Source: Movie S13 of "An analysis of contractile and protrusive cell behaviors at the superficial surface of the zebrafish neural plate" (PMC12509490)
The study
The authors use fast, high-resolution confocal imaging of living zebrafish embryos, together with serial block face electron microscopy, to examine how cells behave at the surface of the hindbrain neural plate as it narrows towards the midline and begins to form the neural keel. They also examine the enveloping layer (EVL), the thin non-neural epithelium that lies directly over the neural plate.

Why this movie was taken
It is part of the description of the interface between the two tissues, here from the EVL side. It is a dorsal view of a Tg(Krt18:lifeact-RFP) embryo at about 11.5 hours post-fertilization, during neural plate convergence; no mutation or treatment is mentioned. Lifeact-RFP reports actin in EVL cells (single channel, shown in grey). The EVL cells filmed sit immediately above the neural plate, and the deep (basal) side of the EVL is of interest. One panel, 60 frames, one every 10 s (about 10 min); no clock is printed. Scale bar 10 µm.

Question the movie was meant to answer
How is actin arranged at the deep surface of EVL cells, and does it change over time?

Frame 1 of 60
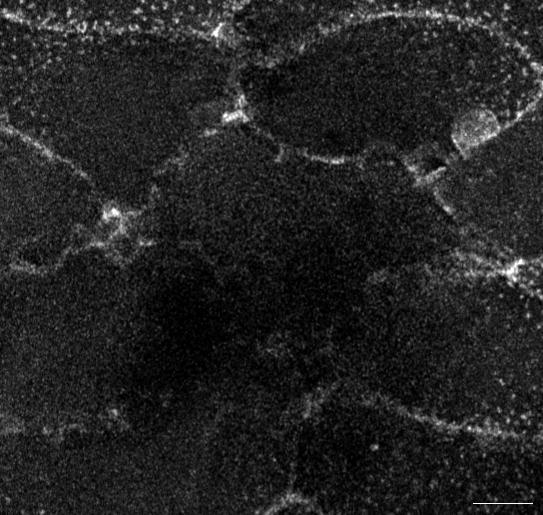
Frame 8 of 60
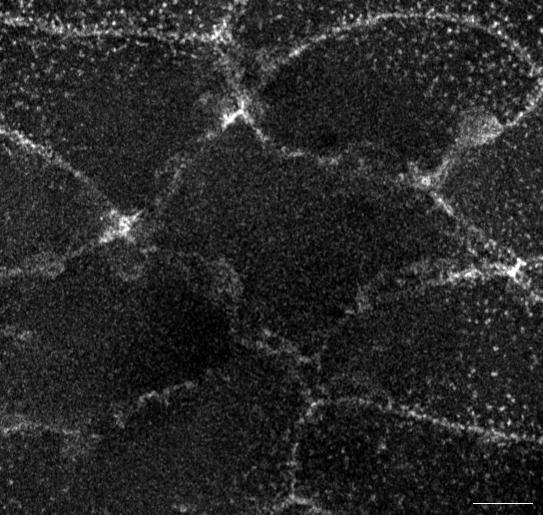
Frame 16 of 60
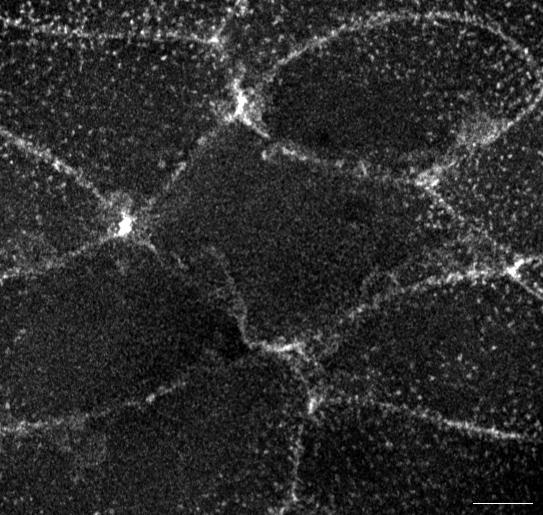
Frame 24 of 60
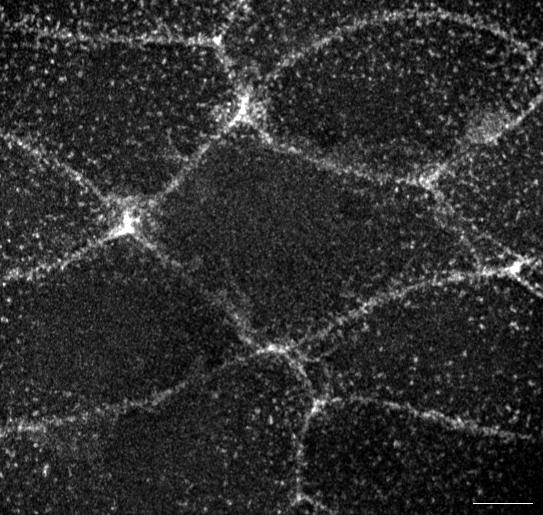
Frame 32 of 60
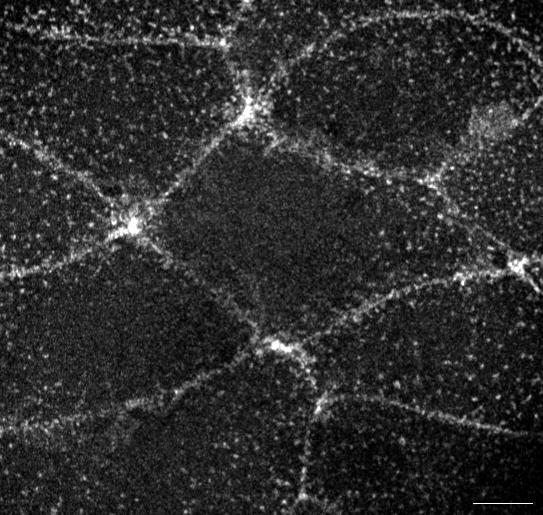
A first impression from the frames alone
One margin site carries an actin-filled rounded body for minutes and then a persistent actin band. Seen: a sharp-edged, filled body about 8 µm wide is present from the first frame, dims around frames 16-24, is rounded again around frames 29-34, flattens by about frames 36-37, and its site remains a broad actin-rich patch or band to the end. Other lobes in the field come and go within a minute or two. Inference: either a stable protrusion, a margin with sustained local activation, or a bump formed over an underlying object such as a neural cell protrusion. A typical bleb is unlikely because of the duration and the filled actin. The rounding, flattening and refilling is not explained by the background.

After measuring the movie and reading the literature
A longer-lived basal lamella under an EVL cell
One rounded, actin-filled flap on the underside of the embryo's covering layer keeps a trace at one border site for ten minutes, partly shrinking and spreading again, and it is one of the basal flaps that the paper itself marks.

What cannot be tested comes first. This movie has one channel, no z-stack and no label in single cells, so the owner of the body, its height and the cause of its changes remain inferred. The count is one site in one movie.

Cells of the enveloping layer (EVL) put out thin flaps from their borders along the deep surface facing the neural plate. The reader picked out one filled, rounded body on an upper-right border. It is real. It is sharp in frames 1-6, blurred and dimmer in frames 7-24, round again in frames 29-35, collapsed at 36-37, and a diffuse patch to the end. Its brightness over the cell interior goes 72, 52, 66, 40, 41 grey levels and never reaches zero. It spans about 7-8 µm along the border and reaches 4-5 µm from it.

Several measurements speak against a strong reading. Apical-looking puncta more than double, which I read as focus drifting outwards, and the detrended body signal follows them (r = 0.50). The early dimming therefore cannot be called biological. The later collapse is better supported: the body loses 39% while puncta fall 11% and two nearby corners do not dim. The site is also not perfectly fixed, shifting along the border at roughly 0.3 µm/min. That is slower than the reported neural speed of about 1 µm/min, but only one direction was measured. Finally, the contrast with other lobes fails: of six lobe sites judged by eye, three last 5 min or more, one of them about 8 min. In Movie S14 one large lobe lasts the whole 5 min.

The paper settles identity as far as the data allow. Figure 8B tints this very body as a basal EVL lamella, the text describes dynamic lamellae from EVL interfaces, and electron microscopy shows thin EVL flaps beneath the neighbouring EVL cell in Movies S12 and S15. Figure 7 and Data S1 add nothing on timing. A bleb is unlikely because the body is filled and lasts minutes; a bump over a neural object is unlikely but not excluded.

The nearest other paper I opened, PMC2700972, already describes basal EVL protrusions in tight contact with neighbouring EVL cells. The source also discusses extension and retraction of these protrusions in general. What remains is the timing of one lamella, with partial retraction and re-extension near one border site. Whether such sites are special is untested. I score it low.

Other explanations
1. Static lamella with focus drift alone, about 10-15% for the whole sequence. For: puncta rise, detrended r = 0.50, puncta fall 11% across the collapse. Against: outline changes between frames 34 and 37, corners keep brightness, frame-to-frame r = 0.05. As contributor to early dimming: about 60%.
2. EVL draped over a neural protrusion, about 5%. For: the site does shift along the border, about 0.3 µm/min, and tissues are closely apposed. Against: slower than the reported neural speed of about 1 µm/min, though only the along-border part was measured and the medial direction is not marked; paper says protrusions do not indent the opposing layer; authors mark it as EVL.
3. Bleb, about 3%. For: smooth round outline; other lobes are ring-like early. Against: filled from frame 1 and lasts minutes.
4. Debris, separate cell or apical structure, about 2%. Against: continuous with border, sharpest when puncta are fewest.
5. Special margin site with sustained activation: untested, and 3 of 6 sites lasting 5 min or more speaks against the need for it.

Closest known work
PMC12509490 (source, opened): same structure and movie, identified as basal EVL lamella, with extension and retraction described in general; no lifetime for it.
PMC2700972 (nearest other paper, opened): wild-type zebrafish EVL cells form basal protrusions in tight contact with the basal side of neighbouring EVL cells, compromised in MZepcam mutants; the passages read use fixed phalloidin and TEM, so no lifetimes.
PMC6119192 (abstract only): oscillating junction-based lamellipodia in endothelium; different tissue.
PMC10173786 (abstract only): lamellipodia-like protrusions at MDCK junctions; cultured cells.
The source's reference 58 on basal EVL protrusions and deep cells was not identified or opened.
Left as new: only the timing of one lamella site.

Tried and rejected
Thresholded component area merged body with border. Raw correlation of body excess with puncta (r = -0.54) reflects opposite trends; detrended and difference values reported. Run-length map missed fainter lobes because of its threshold, so it does not show that others are short-lived. My first statement that the site simply moves with the EVL border was too strong; a check measured a slow shift. The a check drift estimate overshoots the corner tracks, so those were used. Fixed-box series of other lobes were confounded by lobes moving out of the box, so their durations are by eye. No splices or repeats seen; saturation about 0.1% or less.

